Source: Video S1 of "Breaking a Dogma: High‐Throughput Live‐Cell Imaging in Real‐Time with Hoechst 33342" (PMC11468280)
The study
The authors ask whether adherent cells can be counted by their Hoechst-stained nuclei throughout a multi-day recording, rather than only at the end, and test how dye dose and excitation light affect the cells.

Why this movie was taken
It belongs to the initial screen of dye doses. ARPE-19 cells (a human retinal pigment epithelial line; 10,000 cells seeded in this screen) are shown in four panels: without Hoechst ("wo Hoechst", top left), 4 ng (top right), 32 ng (bottom left) and 256 ng (bottom right) Hoechst per 10,000 cells. Phase contrast is grey and Hoechst-stained nuclei are blue. Propidium iodide (5 ng/ml), which marks dead cells, is red. Imaging was with a 4× objective every 20 min for 72 h; the clock is in yellow. Scale bar 1000 µm. In small wells the curved liquid surface makes phase-contrast brightness uneven, brighter toward the well edges.

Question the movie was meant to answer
How do cell number, appearance and death over 72 h compare between cells without Hoechst and cells at each of the three doses?

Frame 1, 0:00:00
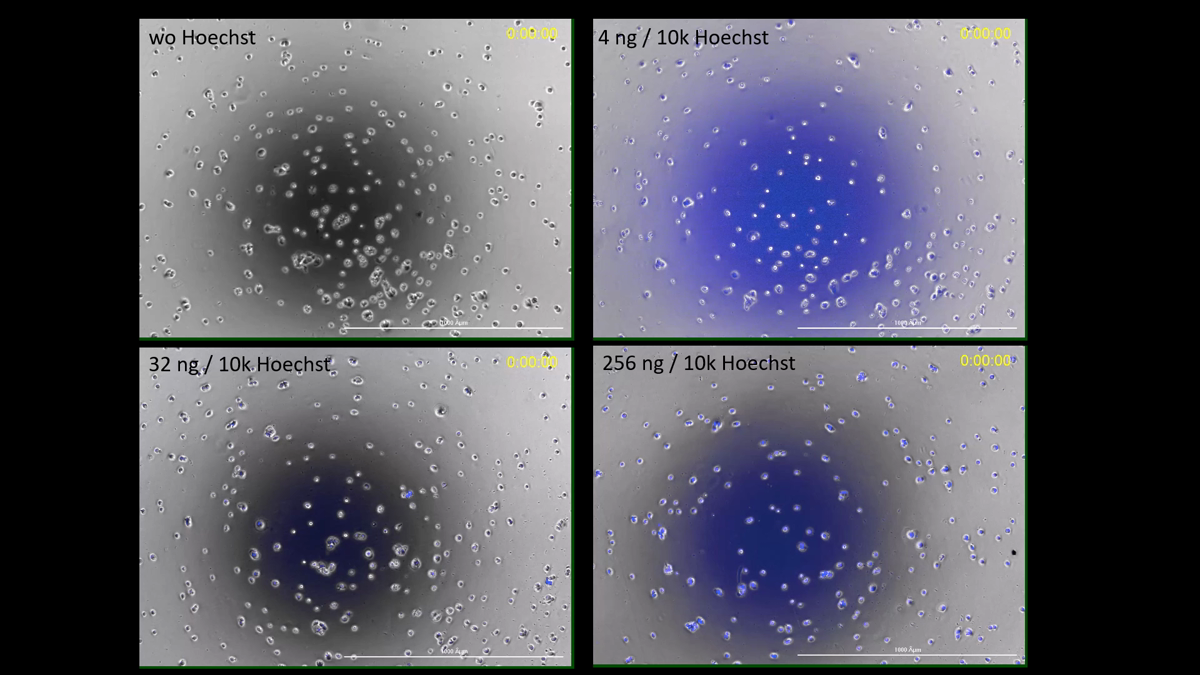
ARPE-19 cells descend from human retinal pigment epithelium. After seeding they normally attach through integrins, flatten, migrate and divide, typically about once a day or slower, until they meet as a sheet. Hoechst 33342 crosses intact membranes and binds the minor groove of AT-rich DNA, so it marks living nuclei. That same binding can hinder replication, transcription and topoisomerase I, and exciting the dye can add photodamage. Propidium iodide enters only once the plasma membrane fails, so it reports death late. The experiment asks how much dye on the DNA these cells tolerate while still spreading and dividing over 72 h.

At time zero the cells in all four wells are freshly settled and not yet spread: nearly all are small, rounded and refractile, mostly single with a few clumps, probably left from incomplete dissociation. Hoechst has already reached DNA at 256 ng, where about nine cells in ten hold a distinct nuclear signal. At both 32 and 4 ng labelling is still faint and patchy, a third to a half of the cells, and does not yet follow dose; the wells may also be scaled differently. The diffuse central glow in the dyed wells is background rather than nuclear dye. No propidium iodide-positive cells are evident, so membranes appear largely intact. Each field holds very roughly 160 to 200 cells, fewest at 256 ng, so later growth should be judged against each well's own start.

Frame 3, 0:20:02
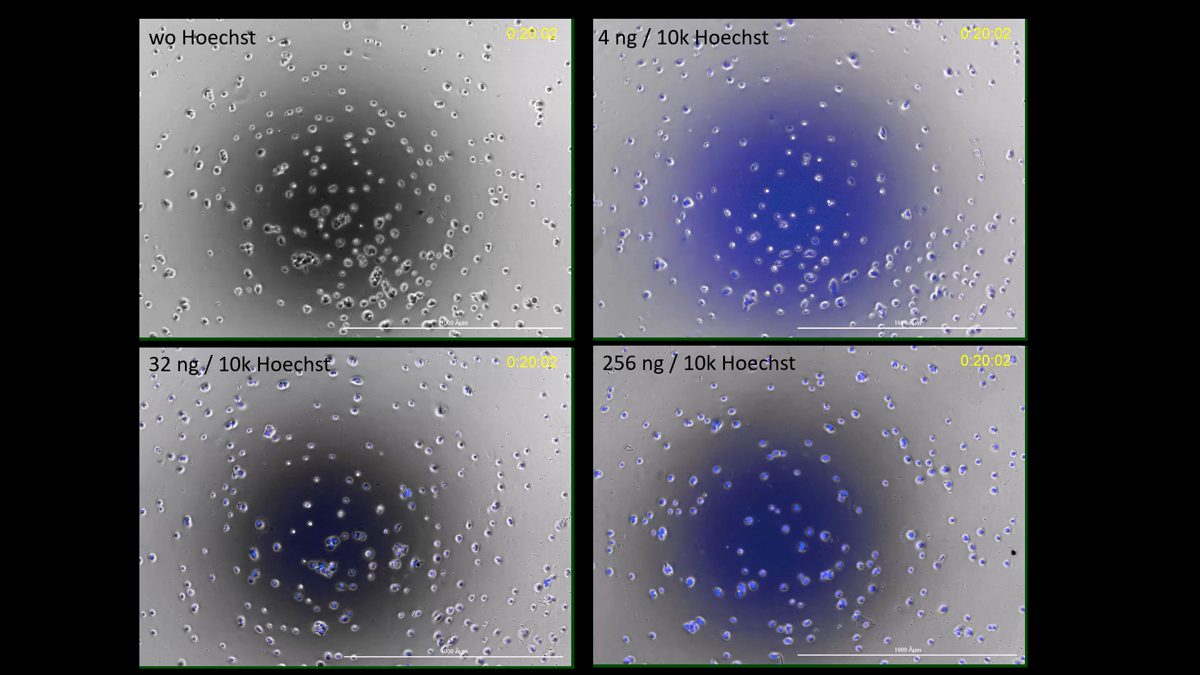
Hoechst is still moving into the living cells and collecting on their DNA, and the 32 ng well changes most. Over these 20 minutes its labelled cells rise from about a third to nearly nine in ten. Those at 256 ng, mostly labelled already, fill in further, and at 4 ng the labelled share grows from under half to about 60%, with fainter nuclei. The dye crosses membranes quickly and fluoresces far more once bound in the minor groove, so the gradual rise probably reflects dye diffusing through the medium, entering cells and being partly pumped out by ABCG2-type exporters. Part of the gain could be cells coming into focus as they settle, and brightness between wells may depend on display scaling.

Most cells keep their places, so they have settled and are probably making first contacts with the plastic. They remain rounded, but several in the centre of the 4 ng well change from compact bright spots to wider, dimmer rings, which fits early flattening, although a small focus shift could look similar. The undyed cells look much the same. No propidium iodide-positive cells are evident, so dye loading has not visibly breached membranes.

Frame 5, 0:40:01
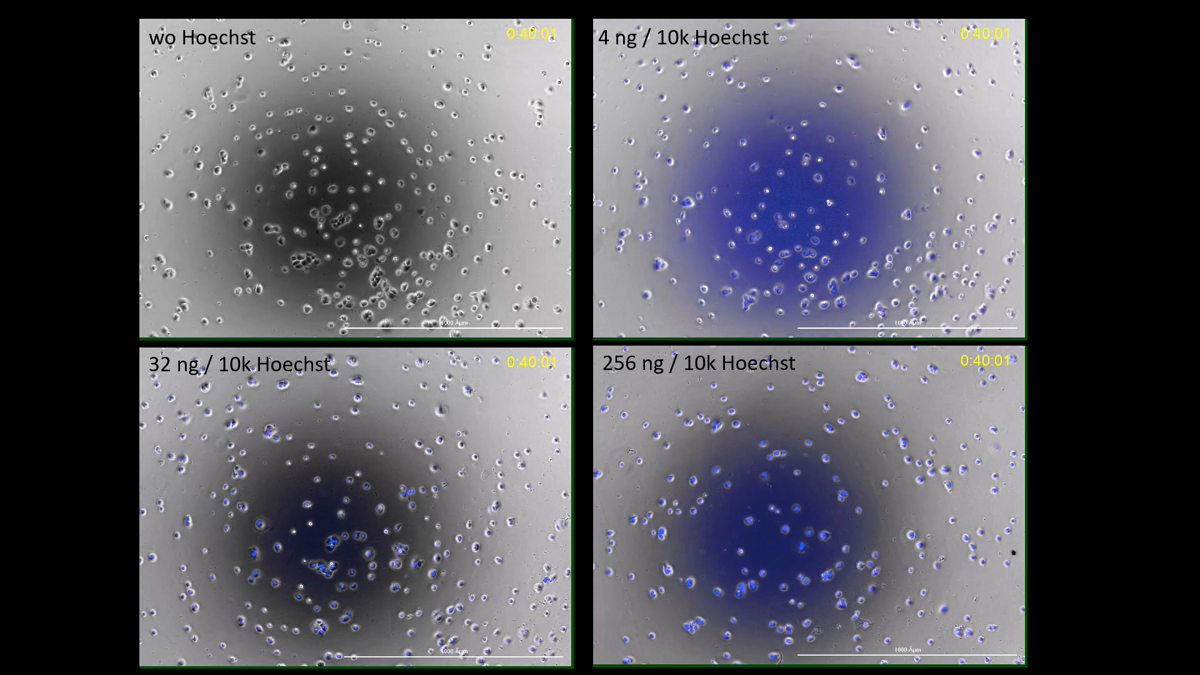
The cells in the low-dose wells are still loading Hoechst onto their DNA, while those at 256 ng look close to a plateau. At 4 ng more nuclei now stand out, including in the clumps and in cells near the well centre, and several cells in the middle of the 32 ng well label more clearly. Nuclear signal at 256 ng changes little, as expected if entry, binding and export are nearing balance, though display saturation could also hide further uptake. The diffuse glow at 4 ng fades slightly, which helps the nuclei stand out, so not all of their gain need be new dye.

More central cells at 4 ng turn from compact bright spots into wider rings, again fitting early flattening or a focus drift. Most cells in every well, dyed or not, stay rounded and in place, probably still building their first adhesions. No propidium iodide-positive cells are evident, so no dose effect on spreading or survival shows yet.

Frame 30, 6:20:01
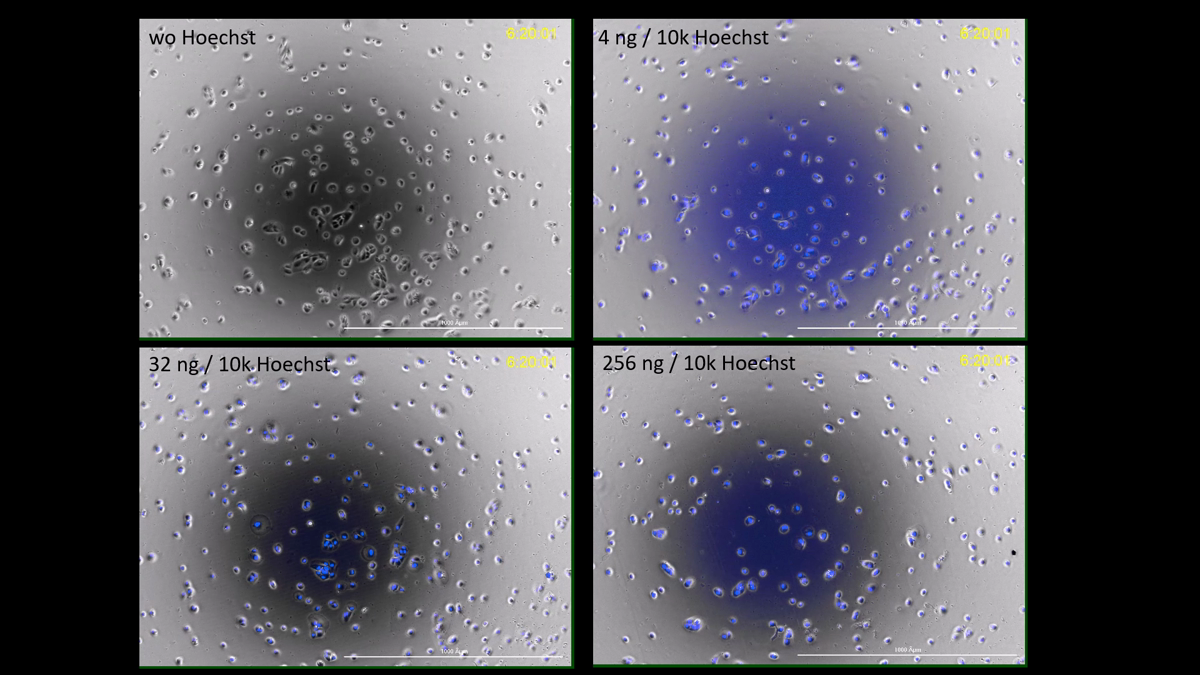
The cells are starting to spread and pull on the plastic, slowly and out of step with one another, and the highest dose appears to lag. Without Hoechst, a minority, mainly in and beside the lower clumps, change from discs to elongated or irregular shapes, and the clumps loosen. This is what integrin adhesion and actin-driven protrusion would produce. Cells at 4 ng do much the same, and at 32 ng a few flatten widely while the central clump broadens. At 256 ng only scattered cells elongate and most stay round in place. Dye-impaired transcription or photodamage could slow spreading, but sparser seeding, with fewer neighbours, could also contribute.

Nuclei at 4 ng stand out more clearly, so the low dose still reaches DNA. Many central cells there are still round, so their earlier widening was probably settling into focus more than flattening. Cell number shows no clear rise, and no propidium iodide-positive cells are evident: any early dose effect is on shape, without visible membrane failure.

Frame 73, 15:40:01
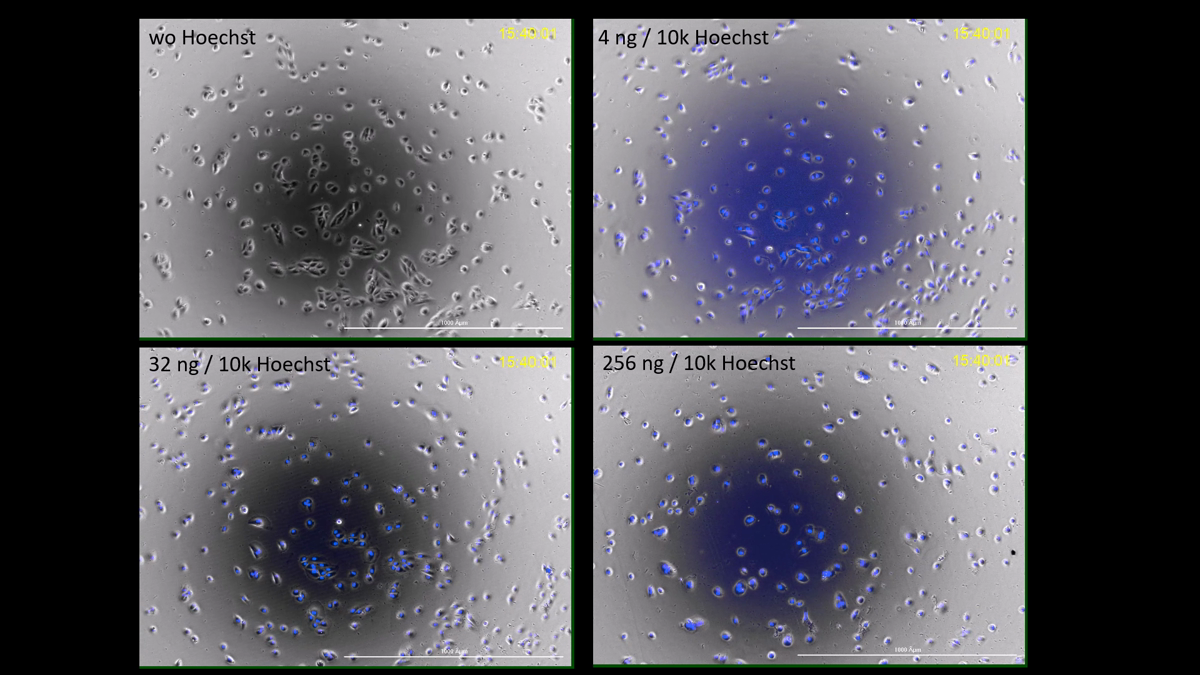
The cells without dye and at 4 ng are moving from attachment to polarised spreading and migration, while those at 256 ng have largely stalled. In the two low-dose wells, cells in the lower clumps lengthen into spindles and fan out gradually over the nine hours, as expected once actin protrusion at one end is coupled to contraction at the other. Many isolated cells stay round, so neighbour contact or local density probably helps.

At 32 ng the cells also respond, but less uniformly: the upper-left clump draws out into a row, the central clump loosens, and a broadly flattened cell narrows into a spindle. At 256 ng most cells remain round and almost in place despite strongly labelled nuclei, and even its clumped cells do not fan out. This well started only about a fifth sparser, with some 170 nuclei against about 190 to 210 in the other dyed wells. That difference could contribute but hardly explains the stall, which strengthens the case for a dose effect, probably through impaired transcription or photodamage.

Some closely paired cells in the low-dose wells may be new daughters, and nuclei at 4 ng rise from about 190 to 230 over the interval, although spreading clumps also make nuclei easier to resolve. No propidium iodide-positive cells are evident, so the stalled cells have not visibly lost membrane integrity.

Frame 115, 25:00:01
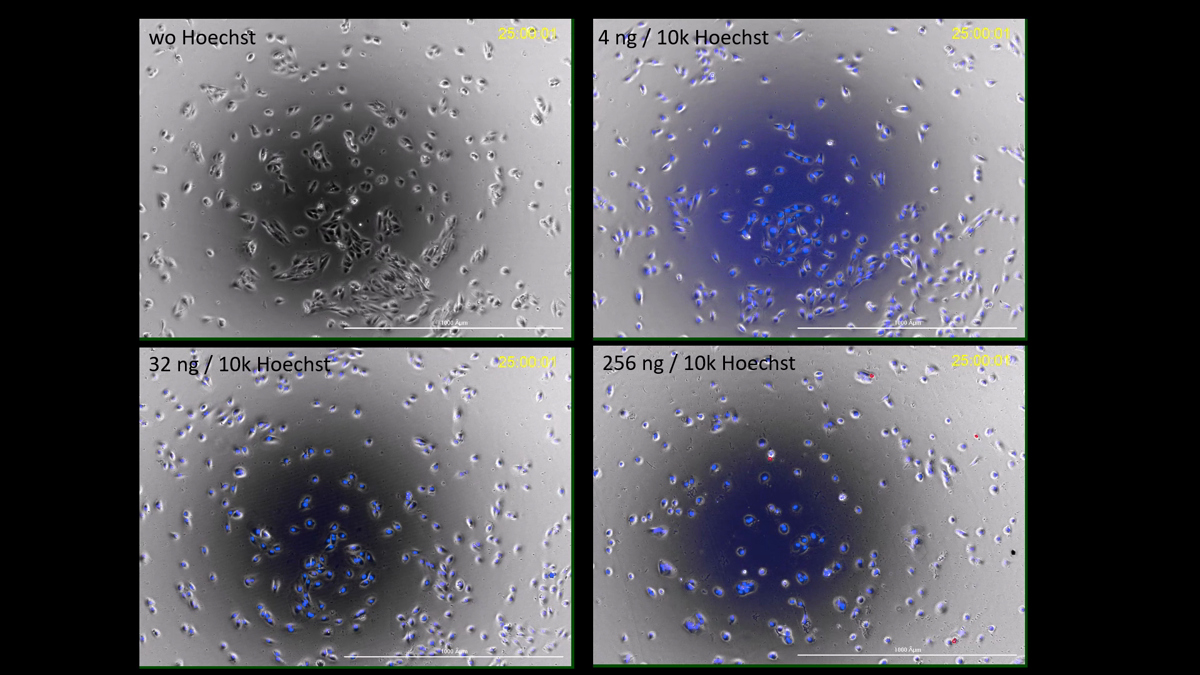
The cells at 256 ng have begun to die, while those in the other wells keep moving and, at least without dye and at 4 ng, probably dividing. Four small propidium iodide signals now mark failed membranes in the highest-dose well, the first appearing at about 20 h 40 min, and none is evident elsewhere. Most of its other cells stay round and fixed in place, with a few shrunken and refractile and some fine debris around them. Such a delay after loading fits accumulated damage, probably blocked transcription or replication plus photodamage, rather than immediate dye toxicity. Sparse seeding alone explains this poorly.

Without dye, spindle cells in the lower clumps gather into a crowded, partly aligned patch that looks denser than before. Migration contributes, but a few bright, rounded cells nearby could be in mitosis, so proliferation is likely. At 4 ng the cells similarly form loose groups near the centre and lower right, and their nuclei now number about 270, up from about 190 at 6 h. At 32 ng they still migrate as fast, and the upper-left row scatters into a loose group, but nuclei stay near 245, unchanged since about 16 h. That well started at least as densely as the 4 ng well, so a milder effect on growth is more likely than a difference in seeding.

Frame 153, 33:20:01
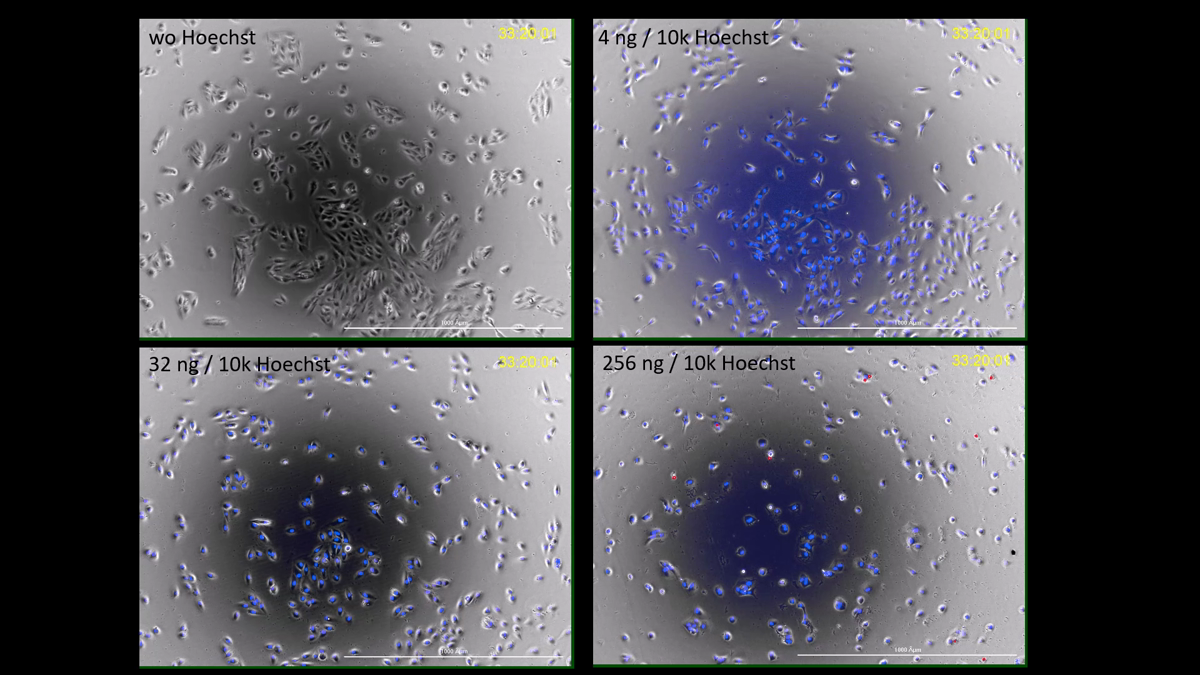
The cells without dye and at 4 ng have moved from scattered migration to colony growth, while the 256 ng population keeps dying slowly. Without dye, the lower patch advances toward the well centre as a crowded, partly aligned sheet, and small groups elsewhere enlarge into separate colonies. Their growth in many places at once favours division over gathering alone. At 4 ng the central and lower-right groups also thicken and nearly merge, and nuclei rise from about 270 to 340. Cells there round up brightly and split: one rounded near 29 h 40 min is a bright doublet 40 minutes later, and another becomes a pair of labelled nuclei by 31 h. This dose therefore does not block mitosis.

At 32 ng the central cells draw into a compact cluster by 33 h, so they can still migrate and associate. The rest of the well fills less, and nuclei stay near 245 although this well started no sparser than the 4 ng well, which points to arrested or much slower proliferation.

At 256 ng propidium iodide signals double from four to about eight, with more debris. Most cells remain isolated, rounded and unstained, and their number does not grow, which suggests lasting arrest with staggered death, probably from accumulating DNA damage or blocked transcription.

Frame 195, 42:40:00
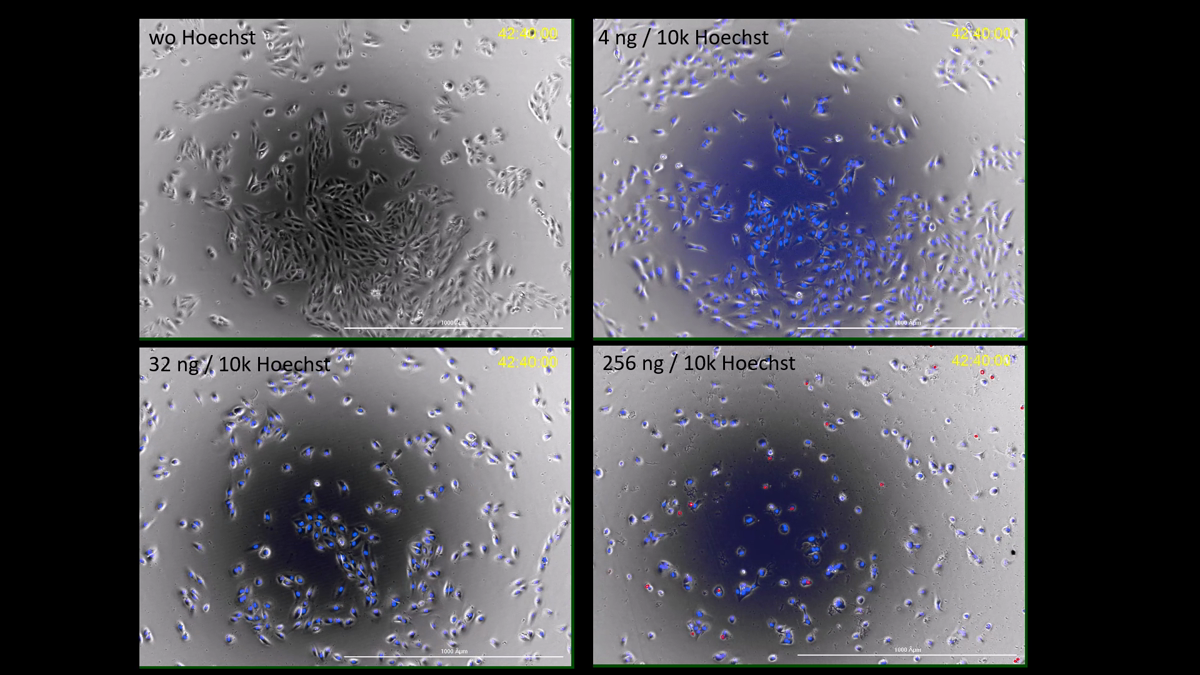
The cells now separate three responses to dye: growth, movement with little growth, and death. Without Hoechst, the lower colony widens steadily across the well centre into a sheet of closely aligned spindles, with files of cells extending ahead. Rounded, refractile cells appear at changing places within it, probably in mitosis. At 4 ng the central and lower-right colonies join and fill in, and nuclei rise from about 340 to 440, so the cells clearly proliferate, though less tightly packed than the undyed sheet.

At 32 ng the central cluster loosens, then re-forms as an irregular band, while a second group gathers beside it. The cells clearly crawl and exchange neighbours, but their nuclei number about 250, hardly more than nine hours ago. One large cell beside the band rounds up by 40 h and is still round and undivided. This strengthens the case for impaired cycling, probably from replication stress or a DNA-damage checkpoint that spares motility, perhaps with failed divisions in some cells.

At 256 ng propidium iodide-positive cells more than double, from about eight to about nineteen, still staggered across the well. Some earlier signals are gone, probably as corpses degrade, detach or shift, so a single count underestimates total death.

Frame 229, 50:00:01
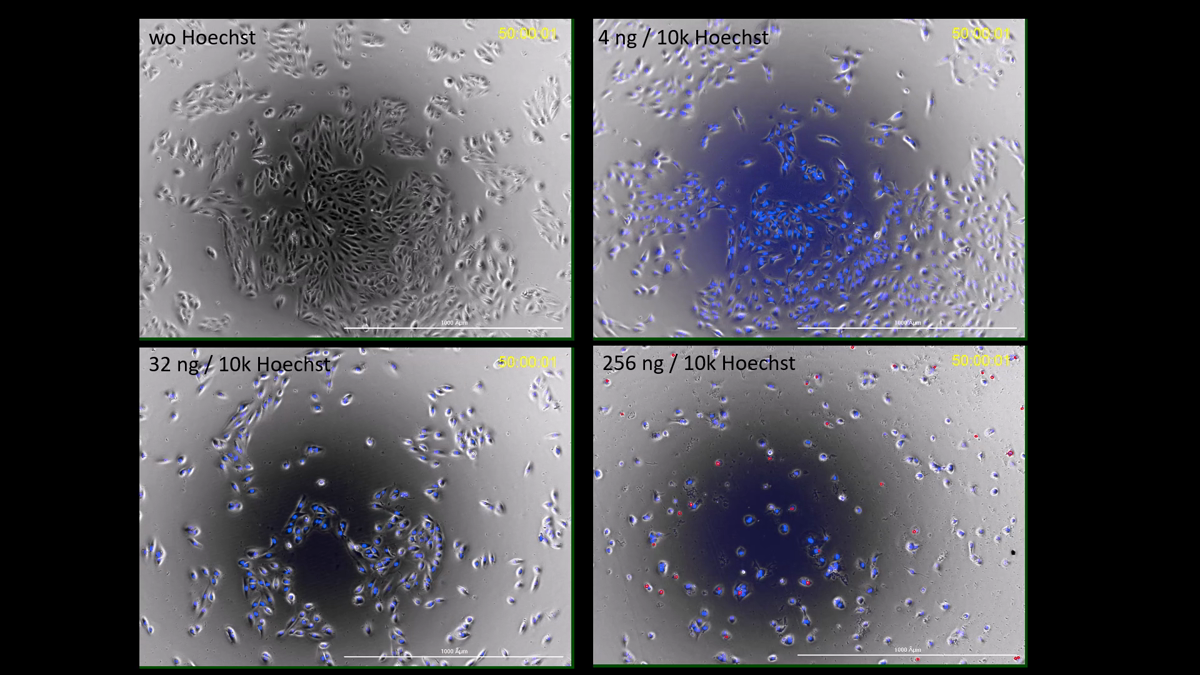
The undyed cells are passing from colony expansion to packing. Their central sheet fills inward and joins groups above it, and many cells become shorter and more closely fitted than the earlier spindles. Crowding probably limits elongation as cell-cell contacts increase. At 4 ng the central and right-hand colonies also thicken, with about 490 nuclei, still more loosely than the undyed sheet, and cells draw apart to leave a smooth-edged bare space on the central colony's left flank.

The 32 ng cells rearrange most. The central band breaks up as its cells crawl outward over several hours, leaving a bare centre between an arch and a curved, crowded group, while cells in the upper-left group align as a stream of spindles. This fits active motility and neighbour guidance without enough growth to fill the space: nuclei number about 260, little changed. A few cells in the arch shrink to small, bright spheres around 49 h but show no split into two by 50 h, so the rounding need not mean division. The large cell that stayed round from 40 h re-flattened by about 44 h undivided. Cycling therefore looks badly impaired, whether slowed or blocked.

At 256 ng propidium iodide-positive cells reach about thirty-three, most earlier ones still in place with new ones added, while most others stay round, isolated and unstained: death remains staggered, with no recovery of spreading.

